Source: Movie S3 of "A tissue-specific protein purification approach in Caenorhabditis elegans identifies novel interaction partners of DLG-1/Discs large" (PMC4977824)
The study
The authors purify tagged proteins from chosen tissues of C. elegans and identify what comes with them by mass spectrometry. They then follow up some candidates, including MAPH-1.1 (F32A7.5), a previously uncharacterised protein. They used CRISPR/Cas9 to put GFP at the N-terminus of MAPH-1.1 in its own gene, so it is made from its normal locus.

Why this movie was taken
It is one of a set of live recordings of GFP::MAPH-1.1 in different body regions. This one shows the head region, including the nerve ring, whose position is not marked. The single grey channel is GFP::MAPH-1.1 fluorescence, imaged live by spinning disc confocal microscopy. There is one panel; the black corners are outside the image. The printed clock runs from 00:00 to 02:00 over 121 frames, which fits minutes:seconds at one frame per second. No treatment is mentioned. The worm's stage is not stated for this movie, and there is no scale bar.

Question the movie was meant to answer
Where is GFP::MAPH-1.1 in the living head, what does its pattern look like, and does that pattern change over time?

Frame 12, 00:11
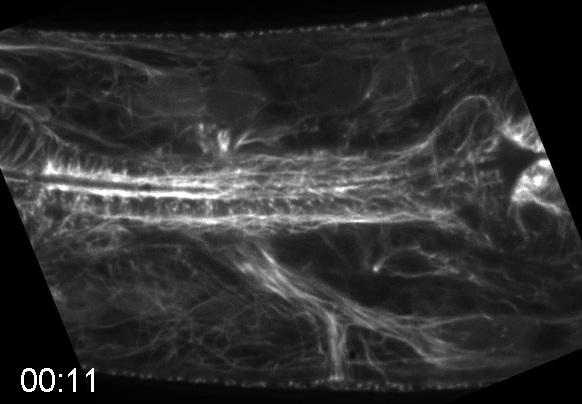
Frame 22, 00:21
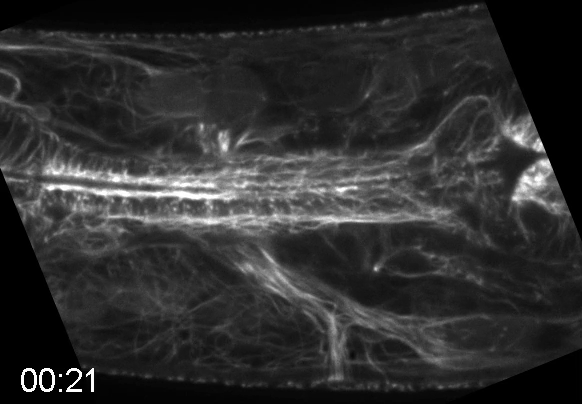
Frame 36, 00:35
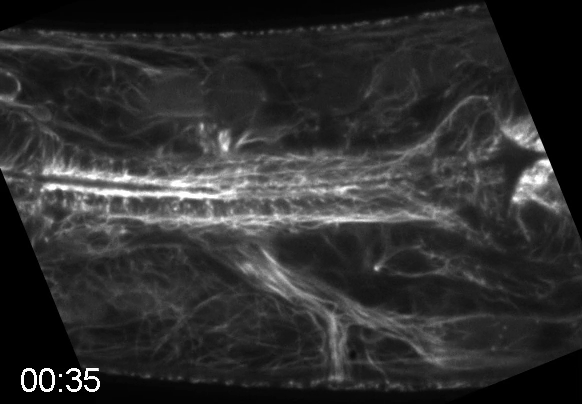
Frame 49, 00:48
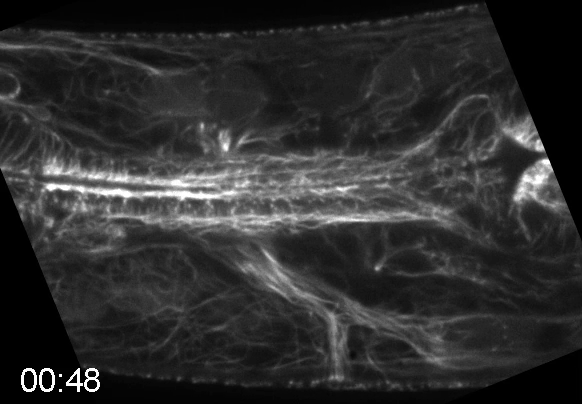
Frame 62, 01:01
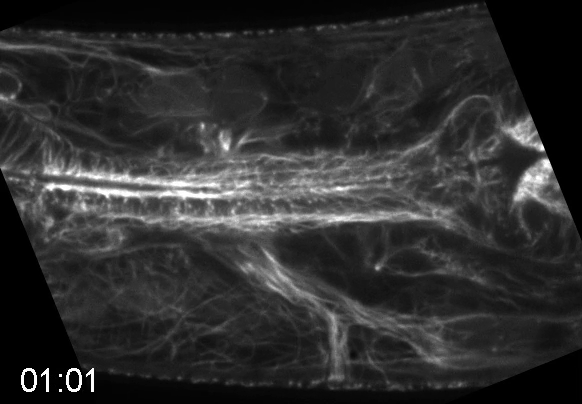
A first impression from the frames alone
A small dorsal focus of GFP::MAPH-1.1 keeps its place for almost two minutes while the filaments meeting it curl, straighten and swap. Seen: a bright point with filaments meeting it is visible at nearly the same place by about 00:10, again at 00:37-00:48 and 01:13-01:26, and is a crisp star from about 01:36 to the end. The filaments around it change from curls and loops to straighter, more upright strands. The notes describe such a hub only beneath the isthmus. Established: many differentiated C. elegans cells organise microtubules from non-centrosomal sites. Inference: one anchored focus with changing arms fits a nucleating or anchoring site, or a narrow cell junction through which filaments pass, better than a chance crossing, because a chance crossing should move when its filaments move. The focus brightens late, so focal drift could contribute.

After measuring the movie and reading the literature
Long-lived bright microtubule node in worm head
In one living worm's head, a tiny bright spot of a microtubule-binding protein stays in nearly the same place for two minutes, but many other spots in the same movie are just as steady and nothing shows that filaments grow from it or are anchored there.

What could not be tested comes first. The movie shows one plane of one worm, with a label that coats whole microtubules. Without end-binding, gamma-tubulin or membrane markers and z-stacks, neither anchoring nor nucleation can be shown. My test for outward growth failed its own positive control, so it says nothing. The test the first reader asked for, whether the point is steadier than crossings elsewhere, could be run and did not favour it.

What is seen: a bright point in the dorsal head, in front of the foremost rounded cell, links through 121 of 121 frames with a scatter of about one pixel. It is there from the first frame. It is the only one of 16 tracks in its patch to last the whole movie. It dims and loosens into two or three dots in about frames 22-37, then from about 01:20 rises to roughly 60% above its starting contrast.

Its surroundings are only partly mobile. The upper-right filament swings from about 302 to 326 degrees and loops form at right, but a lower-left arm stays until about frame 75. The ring around the point keeps its pattern about as well as rings around other points nearby (0.79 against a median of 0.72). The point's position follows the arm's angle to some extent (r up to 0.68, but 0.26 or less once slow trends are removed).

Nor is such persistence rare. In this movie 65 of 1,639 tracks last at least 115 frames, and all four other movies opened contain fixed peaks. Over 20-frame windows, 22 of 26 tracks in one comparison region and 25 of 39 in another are as steady as the focus. One node in the hypodermis movie is visibly star-shaped, with changing arms.

I therefore favour a static meeting place of bundles, perhaps a contact or gap beside the dark void that lies above the point throughout, at about 45%. Crossing filaments (22%) and a process passing through the plane (20%) remain open; a nucleating or anchoring site is about 13%. The late brightening coincides with sharpening of the dorsal patch alone, so a small local focus shift may contribute, although two nearby dark voids barely change contrast.

The source text, Fig. 7 and Fig. S6 describe dynamic arrays and shrinkage, not foci. The nearest paper opened, PMC6514414, reports microtubule growth from epidermal attachments and aster-like foci in embryonic seam cells. What is left as new is one long-lived, unidentified node in one head.

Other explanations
(a) Crossing or overlap of slow filaments, possibly at different depths, about 22% (raised). For: single plane; splitting into dots; no steadier than most other nodes (47 of 65 outside its patch are as steady); lower-left arm static. Against: kept for 121 frames while one arm swings.
(b) Thin process or neurite bundle crossing the plane, about 20%. For: compact (half width about 3 px) and lasting. Against: CV 0.30, higher than the five other fixed peaks measured full-length (0.12-0.25), and splitting.
(c) Anchoring or nucleating site, about 13%. For: lasting, star-like late, brightening. Against or missing: the growth test gave outward-minus-inward -0.119 against a null of -0.001 +/- 0.136 (71 points), but failed to recover synthetic growth reliably, so it is uninformative; the steadiness test that this reading needs did not single the focus out.
(d) Local focus shift as part of the late brightening (modifier, not scored against a-c). For: sharpness of the dorsal patch rises 1.39 to 1.57 while pharynx and ventral stay flat; its low-passed pattern changes more (0.87 vs 0.95 and 0.94); the neighbouring cell rim sharpens late. Against: contrast of two nearby fixed voids is nearly unchanged (-10.0 to -7.0, -8.0 to -7.0), though two others weaken (-14 to -6, -11 to -6).

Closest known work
PMC6514414 (opened at passages), nearest: in embryonic C. elegans epidermis gamma-tubulin, NOCA-1 and GIP-2 sit at hemidesmosomes and junctions; TIRF suggests growth from the hemidesmosome region and from 'aster-like foci within seam cells'. Same: microtubule foci in differentiated cells. Differs: embryonic skin, growing ends tracked. Left as new: only that one unidentified node in a larval-or-adult head lasts two minutes; no mechanism. PMC4608005 (opened at passages): NOCA-1, gamma-tubulin and PTRN-1 puncta in larval epidermis and 1-s movies of head epidermal microtubules. PMC7755398 (opened at passages): same GFP::MAPH-1.1 line with EBP-2; new microtubules largely grow along existing bundles. PMC9714909 (opened at passages): moving RAB-11 vesicle MTOC at dendrite tips. PMC4977824: source.

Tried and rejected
Unlinked peak finding jumped to a neighbour in the dim spell; replaced by linking. First reader's own test, steadier than crossings elsewhere, was run and did not favour the focus. Radial growth test failed its synthetic positive control and is not counted. Annulus-spacing scale check gave no clear period. The 'hub beneath the isthmus' was mislocated in a check and is not used. A check gave no output and a check crashed after two spots; redone in checks.

